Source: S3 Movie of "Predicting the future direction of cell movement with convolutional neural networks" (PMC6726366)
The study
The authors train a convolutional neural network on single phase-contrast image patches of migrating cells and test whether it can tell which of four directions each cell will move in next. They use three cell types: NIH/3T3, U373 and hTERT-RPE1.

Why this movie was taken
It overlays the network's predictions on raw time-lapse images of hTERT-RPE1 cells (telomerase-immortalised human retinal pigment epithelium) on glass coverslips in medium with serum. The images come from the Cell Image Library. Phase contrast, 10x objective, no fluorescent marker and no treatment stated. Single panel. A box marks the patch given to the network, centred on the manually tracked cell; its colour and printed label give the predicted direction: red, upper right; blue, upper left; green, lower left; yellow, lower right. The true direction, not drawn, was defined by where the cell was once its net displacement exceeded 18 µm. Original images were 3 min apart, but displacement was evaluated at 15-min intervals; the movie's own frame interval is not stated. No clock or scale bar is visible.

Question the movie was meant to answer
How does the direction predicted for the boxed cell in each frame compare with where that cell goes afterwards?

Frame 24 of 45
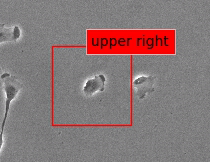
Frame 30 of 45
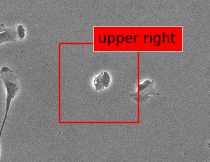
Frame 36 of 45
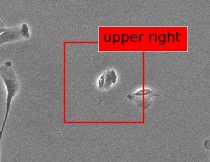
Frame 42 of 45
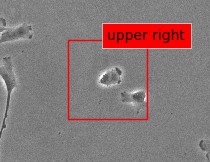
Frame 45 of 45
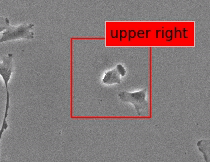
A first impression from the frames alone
Neighbour makes a near U-turn by sweeping its front around its margin in one rotational sense. Seen: ruffling starts at the lower-right end, moves to the lower edge by about frames 26-30, then to the left side by frames 36-41. The thick body shifts the opposite way around the cell, from upper left to top to right. The front-rear axis therefore swings through a large angle, mostly in one sense, without visible contact. Inference: the cell may turn by lateral displacement of protrusion along a continuous lamella, with the final leftward step looking more like takeover by a separate spike. A sustained same-sense rotation differs from random competition between fronts and could reflect lateral propagation of actin activity or a chiral cortex.

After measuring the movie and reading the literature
A cell turns by promoting a side tip
One crawling cell changes heading from lower right to left: its ruffling edge first drifts part of the way around, falls back, and then a separate tip on its left takes over as the new front.

What cannot be tested comes first. The movie shows shape only, so neither actin waves, Rac activity nor a chiral cortex can be tested, and a turning bias needs many cells. What follows is one turn in one cell.

The untracked RPE1 cell does change heading. At frames 16-21 it is elongated, with a tail at upper left and a front at lower right. By frames 29-35 it is a crescent with its lamella below, and by frames 41-45 its front lies to the left. The net change is roughly 135 degrees, clockwise on screen. No repeated frames or drift explain it.

It is not one smooth sweep. Followed in body-centred angles, the ruffling edge moves clockwise from -60 to about -120 degrees at frames 20-27, steps back to -80 at frame 32, and stays near the bottom until frame 35. A separate site at -160 then rises sharply and becomes the new front, while the sectors between the two stay almost empty. The bottom ruffle and a similar spike on the right fade as the left tip grows. The dark cell body also tilts counterclockwise and then back, and a fake-line control leaves the frame-29 and frame 39-41 values almost unchanged.

Some measurements favour the first reader. The halo-based front angle and the directions of newly gained area move mostly one way, and the halo axis does not repeat the body's counterclockwise tilt, although the box line crosses the halo there. The left tip may also descend from the end of the earlier ruffle. So a net turn mostly in one sense, with some lateral drift, is fair; one continuous sweep is not. The first reader's own suggestion of a takeover at the end is supported.

There is no sign of a fixed handedness: 2 of 4 cells examined turn clockwise and 2 of 4 counterclockwise. The two RPE1 cells in this movie turn in opposite senses, as do the two U373 cells in S2. Four cells cannot rule out a small bias.

The source paper does not report this cell or how cells turn; I looked at its text, Figs 2-3 and S1-S4 Figs. Takeover by a stabilised lamellipodium, and protrusions travelling along the perimeter, are both already in print, and biased ruffling before a turn is reported in microglia. This is familiar behaviour, clearly visible but in a single cell, and it deserves a low score.

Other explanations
1. Lateral travel of protrusion along one lamella as the main means of turning (about 22%). For: peak drifts -60 to -120 deg at f20-27, and the new left front later moves from -160 to -180/-200; gained area and halo angle mostly progressive; the right S2 cell swings gradually, -27 to -63 deg over f9-37. Against: step back to -80 at f32 and the empty sectors at f34-41.
2. Chiral cortex or fixed turning sense (about 2%). 2 of 4 cells turn clockwise: this neighbour and the right S2 cell. 2 of 4 turn counterclockwise: the tracked RPE1 cell (by eye; its halo angle was unreliable, and read -39 at f45 with the neighbour in the window) and the left S2 cell (76 to 135 deg, then back to 85). Four cells of two types cannot exclude a small bias.
3. Response to the nearby tracked cell (about 5%). For: the two cells approach and the new lamella points toward it. Against: no contact is seen and the turn starts while they are apart. Soluble or substrate cues untested.
4. Drift or overlay artefact as the cause of the turn (about 1%): speck stable, sites visible beside the line.

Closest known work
PMC3914813 (opened at matching passages) is nearest: it states that a stabilised lamellipodium can take over the lead and set direction, and reviews protrusions travelling along the perimeter. Same: both behaviours seen here. Differs: a model paper; this is one RPE1 turn combining a partial drift with a takeover. Nothing new in kind is left.
PMC6705860 (opened at matching passages): in microglia, biased peripheral ruffles, described as lateral waves, set the direction of a new turn. Differs: period about 6 s and small zigzag turns.
Not opened, abstracts only: PMC7380942 (Rho/Rac waves); PMC10942803 and PMC6527183 (cell chirality on micropatterns).

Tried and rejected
Threshold segmentation: merged with or jumped to the tracked cell from f35, rejected. Registration on empty background: failed, debris speck used; the speck match itself missed in 5 of 11 frames tested. Halo-opposite angle: kept as a rough guide, reported even where it opposes my reading. Tracked-cell halo angle before f25: dark and bright centres mostly under 2 px apart, not used. S2 angle jumps (L f45; R f41, f45, f53) look like mis-segmentation and are not cited. Searches for fibroblast reorientation did not return the experimental paper I had in mind. Correction to my first draft: I had given the bottom-box range as 100-185; it is 100-226, and I had under-reported the measures favouring a one-way turn.

